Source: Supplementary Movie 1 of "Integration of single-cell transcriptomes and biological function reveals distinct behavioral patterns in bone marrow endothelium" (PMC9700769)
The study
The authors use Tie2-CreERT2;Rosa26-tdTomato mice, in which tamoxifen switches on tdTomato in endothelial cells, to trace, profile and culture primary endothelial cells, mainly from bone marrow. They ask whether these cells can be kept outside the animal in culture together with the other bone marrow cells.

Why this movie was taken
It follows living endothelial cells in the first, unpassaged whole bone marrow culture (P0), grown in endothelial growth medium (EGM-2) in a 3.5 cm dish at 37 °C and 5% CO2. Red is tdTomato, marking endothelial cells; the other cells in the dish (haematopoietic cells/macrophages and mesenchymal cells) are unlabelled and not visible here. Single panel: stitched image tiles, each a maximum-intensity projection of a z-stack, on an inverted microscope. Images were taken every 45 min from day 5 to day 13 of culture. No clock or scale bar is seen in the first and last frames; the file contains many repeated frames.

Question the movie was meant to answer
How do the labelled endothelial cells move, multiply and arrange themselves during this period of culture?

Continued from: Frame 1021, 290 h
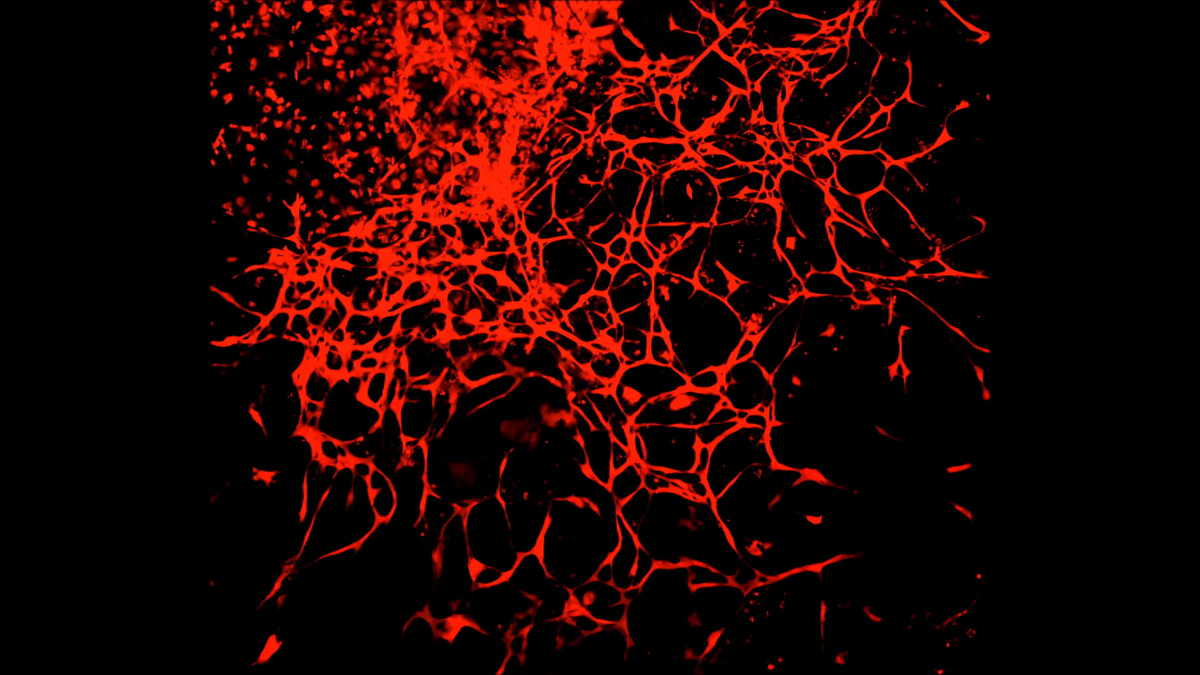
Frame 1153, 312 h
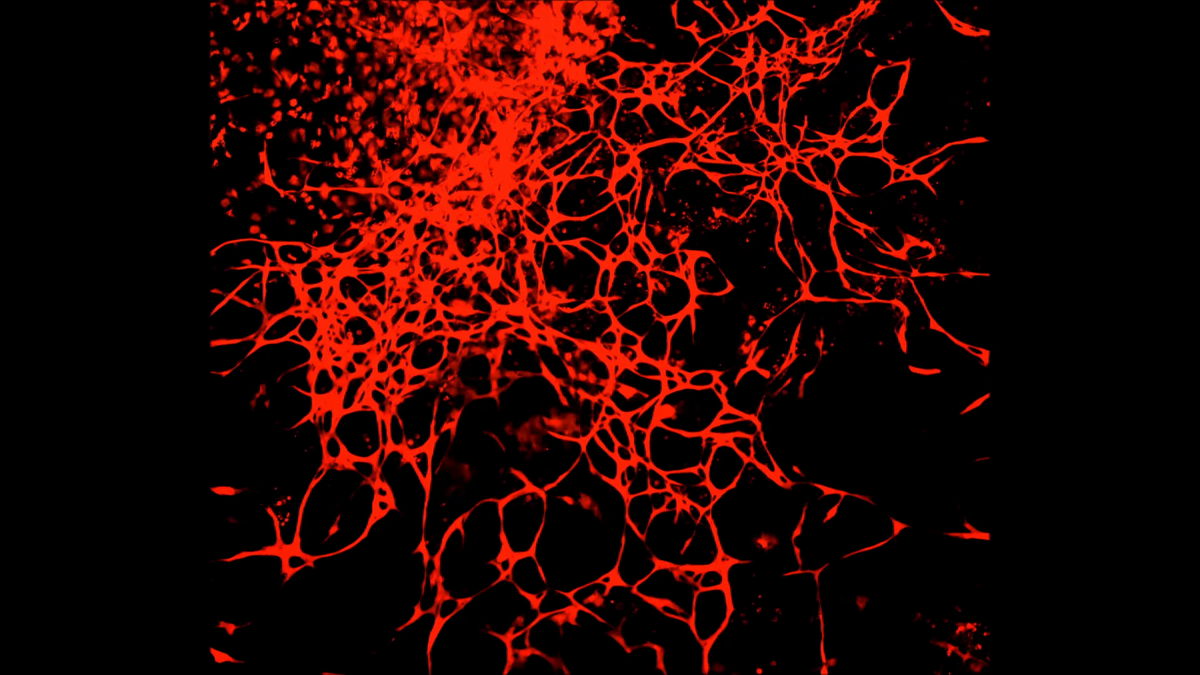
The endothelial cells end the filmed period as a dense, still-turning-over mesh rather than a settled vasculature. Below the loose group's border, cords become more numerous and subdivide into smaller polygons, most clearly from about 301 h, probably through continued division and traction.

Toward the arc, the network loses ground along the lower part of the union. A thin but continuous junction at 290 h is replaced in place by a string of bright beads at 292 h, and by 312 h a wide gap holding fragments separates the two sides, although the upper links stay dense. The straight cord ending at this junction barely recoils at first, so fragmentation of the cells there probably made the break, with tension widening it later; a death marker would be needed to prove the order.

At the front, cells close large loops by about 301 h and maintain many of them, including a long outward triangle. Around the central space, a thick side cord forms by 301–305 h, then part of it thins and breaks while the lower boundary closes again. Blurred labelled cells persist inside, perhaps on a raised unlabelled clump.

Long cords enter the loose group's margin, but its interior remains mostly unassembled. Flow, lumens and identity remain untested here.

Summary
Tie2-lineage cells, cultured with unlabelled marrow cells and growth factors but without flow, organise in two ways: one population assembles a network by dividing, crawling, elongating and testing contacts, while the loose group multiplies as short, separate cells. At 120 h cells are sparse, compact or spindle-shaped. By 159 h they are about four times as numerous and form short chains. Side-by-side bodies replacing single cells (around 126, 135 and 191 h) suggest division. By 207 h the central cluster and arc are joined in a polygonal mesh, which then extends outward, recruiting some scattered cells by 249–253 h. By 270 h it covers much of the field. Turnover never stops: the bridge to the arc breaks by 219 h, re-forms by 242–246 h, and loses its lower part from about 292 h while upper links hold. Cells near the loose group pack into smaller polygons. Loss includes cells that fragment in place, one of an isolated pair at 209 h and others at the bridge at 292 h. Cords probably persist where adhesion withstands traction and cells survive, with VEGF, matrix and stromal neighbours as likely supports; none was tested.

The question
The movie answers this partly: clearly for arrangement, less so for multiplication and movement. Separate cells (120 h) form chains (159 h), a polygonal mesh (207 h), and a broad, still-remodelling network; bright cords enclose about a dozen closed spaces at 210 h, just over 100 at 270 h and 190 at 312 h. Early counts double about every 20 h by the labels. Growth then slows or becomes uncountable as cells merge, and entry from outside the field may contribute. The evenly spaced images would span only 144 h if truly 45 min apart, so rates could be a third faster. Cells crawl, stretch, retract and exchange contacts; projection and crowding prevent tracking most individuals later. Labelled cells therefore survive and organise in mixed P0 culture to the end of filming. Endothelial identity of every cell, lumens, function and survival after passaging remain unshown.

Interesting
1. The loose group grows dense yet mostly stays as short, separate cells beside the mesh (207–312 h). The authors' caption describes two bone marrow endothelial populations organising distinctly, and their Movie 2 shows a colony from one cell growing crowded without making a mesh. A second endothelial subtype is therefore more likely than a haematopoietic one, though a similar Tek-CreERT2 line also labels about 1.9% of cultured marrow stromal cells (PMC10733381). In their Matrigel movie, P0 endomucin-positive cells mostly gather into separate clumps while passaged negative cells form meshes, so endomucin is a candidate marker; this movie cannot say which population is which. Stain for VE-cadherin, endomucin, CD45 and PDGFRα, then replate sorted cells at matched density.

2. Several isolated cells stay compact for up to about a day: a lone spindle from 147 to about 172 h, and the broad cell beside the cluster from 155 to about 183 h. They then spread again, and two probably divide (by 191 and 207 h). Reversible loss of spreading, perhaps awaiting matrix, neighbours or fresh medium, could preserve founders. Confidence is moderate, because identities are inferred from position. Track at shorter intervals with cell-cycle and caspase reporters, with and without a medium change.

3. Cells bound a large central space without filling it (270–312 h). Blurred labelled cells are already there by about 231 h, before cords close around it, so the obstacle may predate the mesh. A raised stromal or haematopoietic clump may exclude cords; confidence is low. Image z-stacks with brightfield, stain stroma and macrophages, and remove the clump or deplete macrophages.

